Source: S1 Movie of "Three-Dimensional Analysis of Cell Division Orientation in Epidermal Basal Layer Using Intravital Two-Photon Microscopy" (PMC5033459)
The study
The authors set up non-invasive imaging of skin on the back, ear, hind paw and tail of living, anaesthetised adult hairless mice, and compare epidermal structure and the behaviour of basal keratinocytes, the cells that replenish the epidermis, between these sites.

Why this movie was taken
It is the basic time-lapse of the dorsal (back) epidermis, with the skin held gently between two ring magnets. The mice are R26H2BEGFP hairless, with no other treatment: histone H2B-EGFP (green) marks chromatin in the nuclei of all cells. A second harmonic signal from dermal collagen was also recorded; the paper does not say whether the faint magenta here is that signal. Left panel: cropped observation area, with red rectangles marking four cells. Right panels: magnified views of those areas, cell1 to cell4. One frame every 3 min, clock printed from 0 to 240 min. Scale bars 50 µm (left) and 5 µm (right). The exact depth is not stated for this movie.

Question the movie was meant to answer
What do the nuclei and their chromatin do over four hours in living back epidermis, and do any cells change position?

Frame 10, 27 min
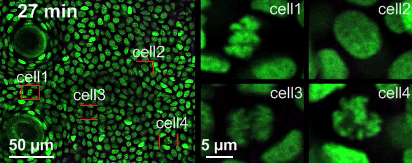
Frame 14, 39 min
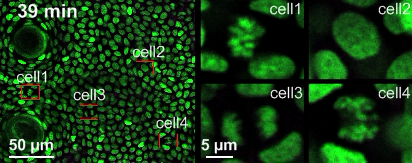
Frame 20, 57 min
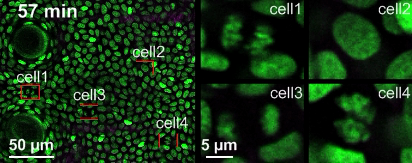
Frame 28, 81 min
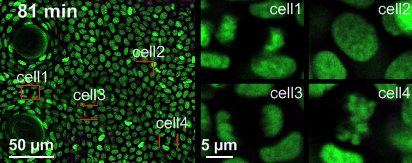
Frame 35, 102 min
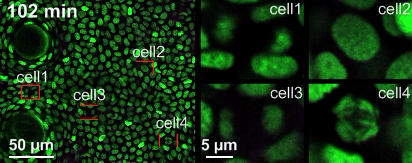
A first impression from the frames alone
Horseshoe-shaped chromosome masses repeatedly open toward a future spindle pole. Seen: cell4's chromosomes repeatedly form a C, Z or two-lobed mass with its gap on the same flank (27, 39, 48, 66, 87, 96 min), and at anaphase one sister set moves to that flank. Cell2 shows a gap on its upper-left or upper side at 147, 162 and 177 min, roughly where one set later goes. Established: chromosomes often curve around one pole or a half-formed spindle when bipolarity is delayed. Inference: slow or unequal pole separation, with one dominant pole, may hold these cells in prometaphase and foreshadow the final axis. This is a more specific cause of the delay than 'checkpoint active'. A single section through a ring-shaped prometaphase array could mimic it.

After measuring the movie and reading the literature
Bent chromosome mass gives no clear early axis
In 2 of 5 dividing mouse skin cells measured, the packed chromosomes kept a notch mostly on one side for about an hour, but mostly after they had lined up as a plate, when a notch must face one future daughter or the other; whether a slow or dominant spindle pole causes it was not tested.

The decisive tests, pole-to-pole distance and full z-stacks of cell4 and cell2, cannot be run here: there is no spindle marker and the movies omit those stacks. The pole mechanism is therefore untested, and what follows concerns shape and timing.

A skin cell entering mitosis gathers loose chromosomes into a plate between two poles. The first reader saw two cells whose chromosomes looked like a horseshoe open toward one later daughter, and proposed slow or unequal pole separation.

The shapes are real in 2 of 5 cells measured. Cell4's largest notch faced the later left daughter in 18 of 26 frames and the other in 3; cell2's counts were 21 and 1. With other masks cell4 drops to 13-17 of 27. Only cell4's bend is significant about its own plate; cell2's is not.

Much of the link with the division axis follows from geometry. In three comparison cells the notch of a plate faced one daughter or the other in 32 of 33 frames, divided 19 to 13. Both cells have an elongated plate near its final direction for most of the wait: from 36 min in cell4 and about 150-160 min in cell2. The paper stages cell4 as metaphase from 42 min. Two working poles by then is an inference.

The early frames disagree. Cell4's gap is 46-123 degrees off the final axis through 33 min at every threshold and swings round with the plate. Cell2 speaks partly against me: at two of three thresholds its late-prophase gap is already within 33 degrees, then mostly drifts 34-70 degrees off at 141-150 min. Its elongated nucleus points the same way, so this need not mark a pole. The early gap thus predicts the axis in at best 1 of 2 cells.

Cell1 shows no lasting bend, cell3 a weak opposite one, S4 none; S2 is cell4 again. S3 shows that one plane can make a half-moon that the next plane fills. That division is oblique, whereas all 23 measured dorsal divisions were parallel, so the comparison is weak, and a flat ring cut edge-on would not favour one side. Cell4 probably has a modest real cup.

Convex rosettes and equatorial rings are described in cultured cells, and centrosome placement is known to affect mitosis. New here is only the in vivo sighting. Holder stress may lengthen metaphase; untested. The authors' 1-um stacks or a centrosome reporter would decide.

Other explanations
1) Slow pole separation with one dominant pole holding the cells in prometaphase (first reader): about 0.1. Needed test, pole-to-pole distance, cannot be run. For: lasting side in cell4 and cell2; mass centroid 0.25 and 0.51 um away from the notch-side sister, relative to the later sister midpoint; cell2's late-prophase gap near the axis. Against: a plate near its final axis within roughly 10-20 min of chromosome break-up; cell4's early gap off-axis; cell2's gap 34-70 deg off at nearly every 141-150 min frame; cell1's 0.44 um centroid offset without bend.

2) Optical-section effect alone, no real cup: about 0.15. For: S3 planes; residual signal; dim veil in cell2's gap at 147-150 min. Against: edge-on dorsal plates; same side over about 20 frames in cell4. Residual signal may also be axial blur.

3) Cell2's early gap follows the elongated nucleus or uneven chromatin rather than a pole: plausible, about 0.4 for those frames alone. For: nuclear long axis within about 20 deg of the division axis. Untested.

4) Holder stress or ischaemia lengthening metaphase: about 0.1 as a contributor. Authors report nuclear distortion and stopped metaphase in ischaemic skin. Against: all four cells reach anaphase.

5) Noise, drift, splicing: under 0.05. No repeated frames; neighbour shift median 0.2 um, at most frames below 1 um; authors corrected drift. Bleaching and some dim or displaced frames exist (for example 23 and 70).

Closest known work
Nearest opened: PMC5832872 (Itoh 2018, by keyword): prometaphase rosette as a typical convex chromosome arrangement, then congression, equatorial ring, bi-orientation. Same: curved or ring-like array before a plate. Differs: cultured cells with spindle and kinetochore detail. What is left as new: only that similar shapes, with a lasting side in 2 of 5 cells, are visible in living mouse skin.

PMC8014196 (opened) and PMC10791920 (opened): centrosome separation and placement before envelope breakdown affect spindle assembly, timing and fidelity. Differ: centrosomes seen; no chromatin gap read-out. They report placement on the shortest nuclear axis, whereas cell2 divided near its nuclear long axis.

PMC6959978 (opened): embryonic epidermal spindle orientation changes through metaphase and telophase; about apical-basal angle, not bend.

PMC11092853 (preprint, opened): chromosome sets beside the centrosome axis; no horseshoe gap in the passages read.

Magidson 2011: known only by citation in PMC5832872; not found in search, not opened.

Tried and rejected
Counting S2 as a repeat (it is cell4). Using notch-versus-anaphase angle over all frames as proof (32/33 comparison frames do the same). Centroid offset as sign of a dominant pole (cell1 has it without bend). Reading cell4's 3D shape from the S2 rendering (oblique view). Testing for an empty gap (blur and out-of-plane chromatin not separable). My first statement that neighbours stay fixed: corrected to a measured shift. My first statement that cell2's early gap does not foreshadow the axis: narrowed, since late prophase goes the other way. Searches for horseshoe reports and in vivo timing found nothing closer.

